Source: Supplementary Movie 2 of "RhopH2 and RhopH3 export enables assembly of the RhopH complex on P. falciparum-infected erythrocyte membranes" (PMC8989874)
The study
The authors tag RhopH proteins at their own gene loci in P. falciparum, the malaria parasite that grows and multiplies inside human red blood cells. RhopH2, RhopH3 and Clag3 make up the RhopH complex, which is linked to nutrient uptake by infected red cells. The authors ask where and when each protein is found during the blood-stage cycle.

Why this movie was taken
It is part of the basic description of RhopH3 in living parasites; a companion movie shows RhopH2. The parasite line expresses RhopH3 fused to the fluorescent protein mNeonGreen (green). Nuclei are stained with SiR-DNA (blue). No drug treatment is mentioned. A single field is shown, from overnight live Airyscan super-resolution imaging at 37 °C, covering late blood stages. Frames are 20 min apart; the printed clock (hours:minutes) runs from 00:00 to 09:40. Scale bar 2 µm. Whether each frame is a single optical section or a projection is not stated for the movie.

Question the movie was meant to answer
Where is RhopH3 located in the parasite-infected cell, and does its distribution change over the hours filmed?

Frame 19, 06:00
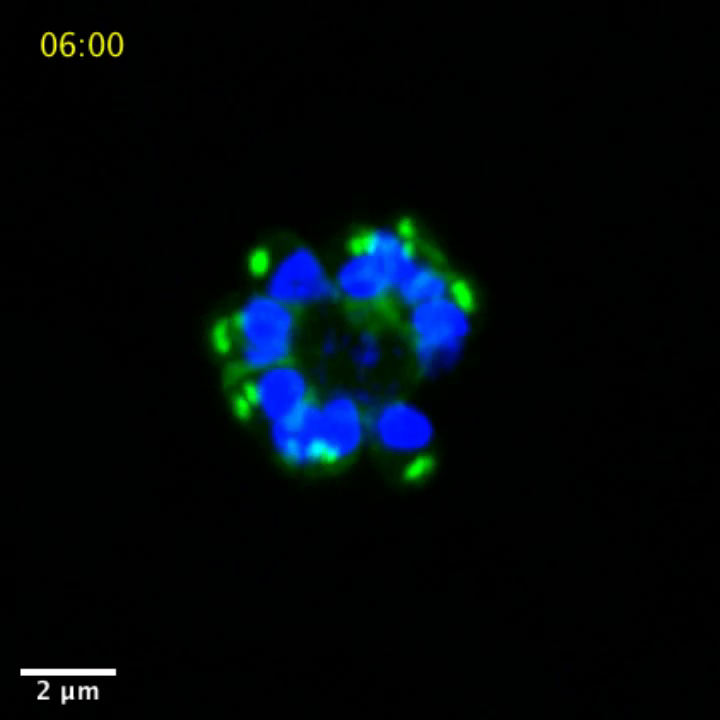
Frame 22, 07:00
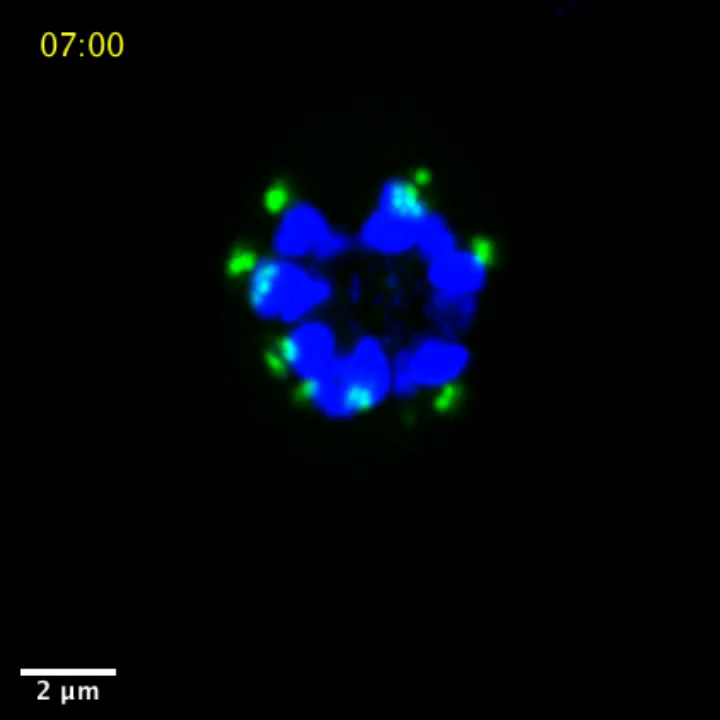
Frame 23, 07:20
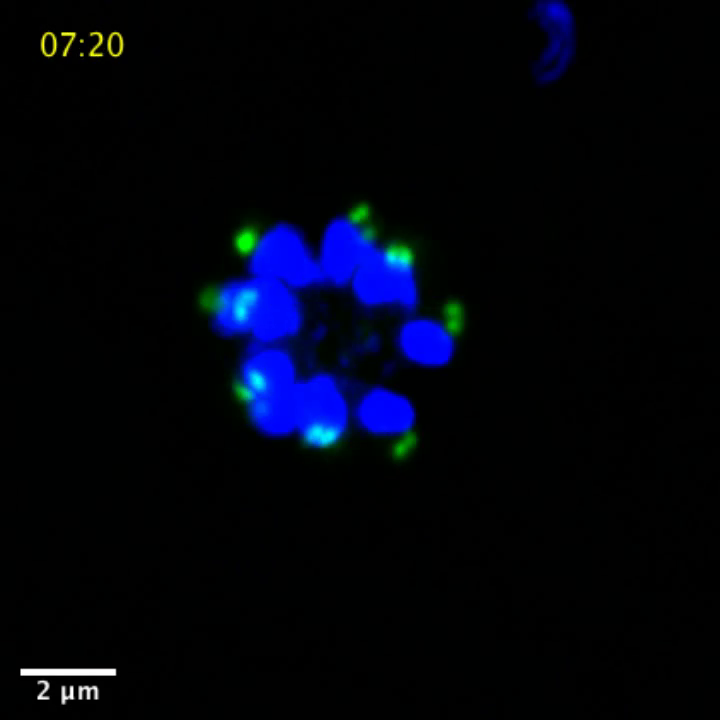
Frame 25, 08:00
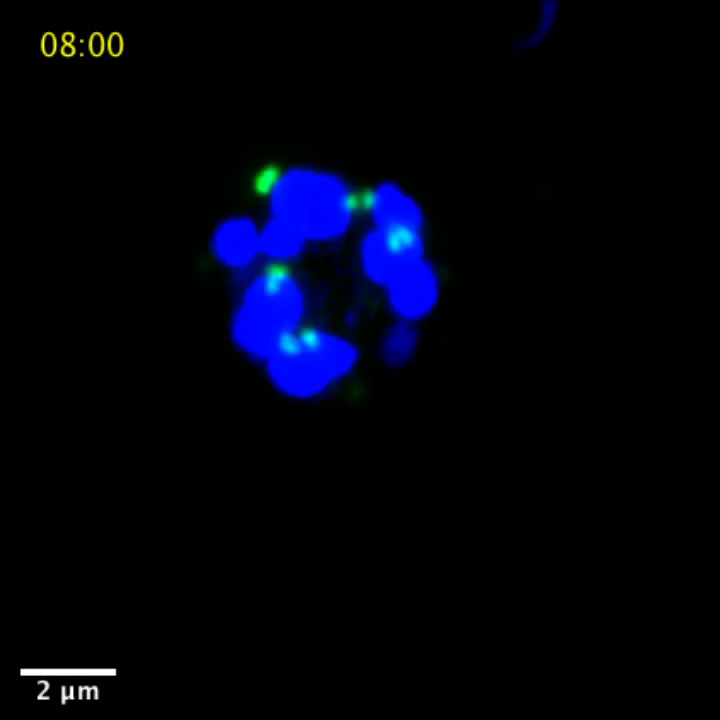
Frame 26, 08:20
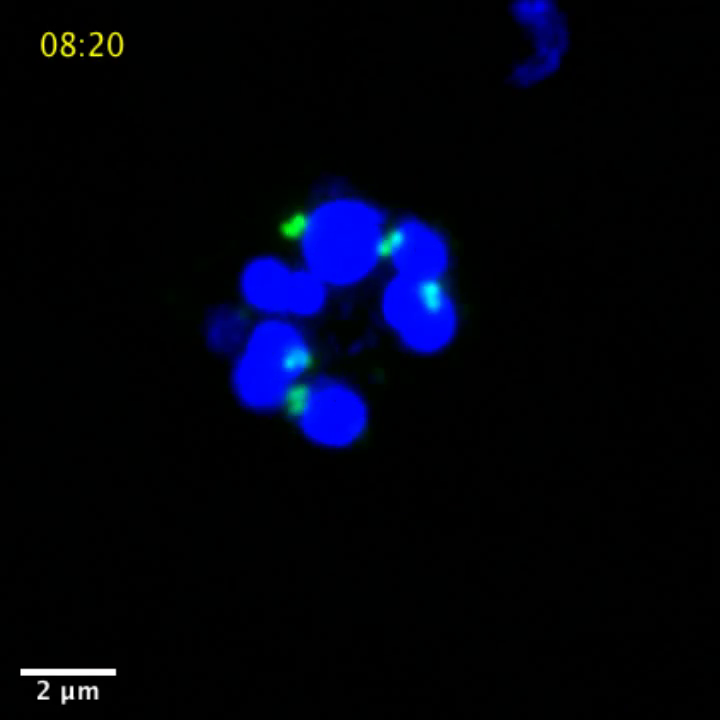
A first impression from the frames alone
One-frame RhopH3 haze between loss of the weak pool and complete clearance. Frames: the weak RhopH3 arcs and central signal present at 06:40 are mostly gone at 07:00, while the apical stores remain. My earlier notes recorded a very faint, even haze of about 8 by 6 µm at 07:00 only; it is barely visible on the contact sheet. Knowledge: in egress the vacuole opens before the host membrane. Inference: a mobile RhopH3 pool leaves the vacuole, is briefly held by the host membrane, then escapes. This would imply that part of the late extra-rhoptry RhopH3 is soluble or loosely bound and is lost at egress, not carried over. Leakage from a dying parasite is the main alternative.

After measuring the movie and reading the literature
Vacuole RhopH3 tag spills through host, then vanishes
In the one malaria-infected red cell filmed, the weak RhopH3-tag glow around the daughter parasites mostly disappears between two frames while their bright apical stores stay unchanged; for one frame a very faint glow fills a smooth, host-cell-like oval and is then gone, which would fit the vacuole opening before the host cell, though no membrane was marked.

Before a malaria parasite's daughters leave a red cell, two membranes must open: the vacuole around the parasites, then the host membrane. This movie may catch the tagged RhopH3 signal between those openings, in one cell and one frame. The tests that would prove it, membrane markers, faster frames, raw stacks and more cells, could not be run.

What is seen is real. Until 06:40 the tag marks bright apical stores plus a weaker pool around and between the daughters, with nothing beyond the rosette. At 07:00 the weak pool is down 83% while the apical stores are unchanged, 2891 versus 2857 bright pixels; bleaching or a focus change would not easily do this. In that frame only, faint green fills a smooth 7.7 x 5.9 µm oval around the rosette: 3.9 levels against about 1 before and after, without blue. It is filled rather than rimmed. By 07:20 it is gone.

The best explanation, inferred, is that the vacuole opened, its mobile green content spread into the host interior, and the host membrane then leaked. Published live imaging puts egress 446 seconds after vacuole rupture, so a 20-minute series could catch it by chance. Several results pull the other way or limit the claim. The daughters never scatter by 09:40, and the rosette shrinks after the event, so a dying schizont remains a serious alternative. Dim signal in the oval is well below the signal lost. Movie 1 (RhopH2) shows no such frame, though RhopH2 has no described vacuolar pool.

The reader's molecular conclusion needs correcting. The source paper assigns the vacuolar signal to the cleaved C-terminal piece carrying mNeonGreen: its double-tagged line lacks the N-terminal red tag there. It also says the signal vanishes just before egress and is probably not membrane-bound. An earlier study blotted a soluble ~30 kDa product, presumed degraded, and a reviewer called it 'degraded or lost to spent media'. Loss of the weak pool and its likely solubility are therefore in print.

The haze itself is not reported in what was read. The published Fig. 1b panel is the haze frame, labelled one frame later, at a contrast that hides it. The nearest opened paper shows dye leaving the vacuole while the host membrane still encloses the daughters. What is left as new is one image of the RhopH3 tag doing the same: a new case of a known kind. Faster imaging with a host-membrane marker, and supernatant blots taken at egress, would decide it.

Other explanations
1. Dying or damaged schizont opening both membranes: about 27% (within the 80% leak reading). For: no dispersal by 09:40, shrinking rosette, rising SiR-DNA signal. Against: apical stores unchanged at 07:00. It is the main alternative to 'egress', not to the leak.
2. Weak pool released from inside the daughters, not from the vacuole: about 8%. For: arcs and daughter surfaces are not resolved from vacuole space. Against: Suppl. Fig. 2 and the authors' vacuole assignment; apical stores intact.
3. Destruction of most of the fragment in place, with only a small leak forming the haze: about 7%. For: the haze accounts for only part of the loss and Ito et al. found no fragment in spent medium. Against: destruction alone gives no oval haze.
4. Focus change or missed planes: about 2%. Against: the Fig. 1b MIP labelled 07:20 matches movie frame 22 spot for spot and shows no weak pool; apical area is unchanged. That the whole movie is a projection is inferred.
5. Codec, display or blur artefact: about 2%. Against: neighbouring frames are at background and the oval reaches about 1.2 µm beyond the hull.
6. Bleaching: under 1%; apical signal is unchanged in the same step, although saturation blunts that test.
SiR-DNA bleed-through is excluded (blue 0.01). Rhoptry discharge as source is unlikely.

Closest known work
NEAREST OPENED: PMC5612957 (by keyword): Lucifer Yellow leaks out of the vacuole on vacuole-membrane rupture while merozoite clusters stay within a phalloidin-permeable, unruptured host membrane (heparin-treated). Same order and same kind of lumenal leak; differs: dye and heparin, not RhopH3.
PMC5349850 (by keyword; Ito 2017): RhopH3 is cut near its C terminus; a ~30 kDa soluble fragment is seen only in schizonts, absent from spent medium and new cells, taken as rapidly degraded. Same fragment; differs: blots, no imaging of its fate.
PMC13183284 (by keyword): live imaging, vacuole ruptures ~54 s after rounding, egress 446 s later; EXP2 membrane marker, no lumenal RhopH3.
PMC10325081 (by keyword): states rounding, vacuole leakage and rupture, then host-membrane poration.
PMC5365315 (by keyword): loss of the RhopH complex does not alter egress; no leak in passages read.
PMC5380091 (Hale 2017): could not be opened; title only. PMC7840181: abstract opening only.
LEFT AS NEW: one image, in one cell, of the RhopH3-tag signal filling the host interior before it clears.

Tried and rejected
Looked for the haze with a fixed region in frames 17-30 (only frame 22 positive); checked blue bleed-through, background, apical constancy and figure MIP. A fixed-threshold haze test failed to discriminate, because it also picked up spot halos and nucleus edges. A signal budget could not be closed: the dim signal in the oval was 199 against 619-897 lost; saturation, projection and unknown scaling prevent a volume estimate. RhopH2 equivalent in Movie 1: none caught. SUB1 cleavage of RhopH3 as the trigger: nothing in the passages read tested it. Needed but not possible here: raw stacks, membrane markers, faster frames, more cells, supernatant blots.

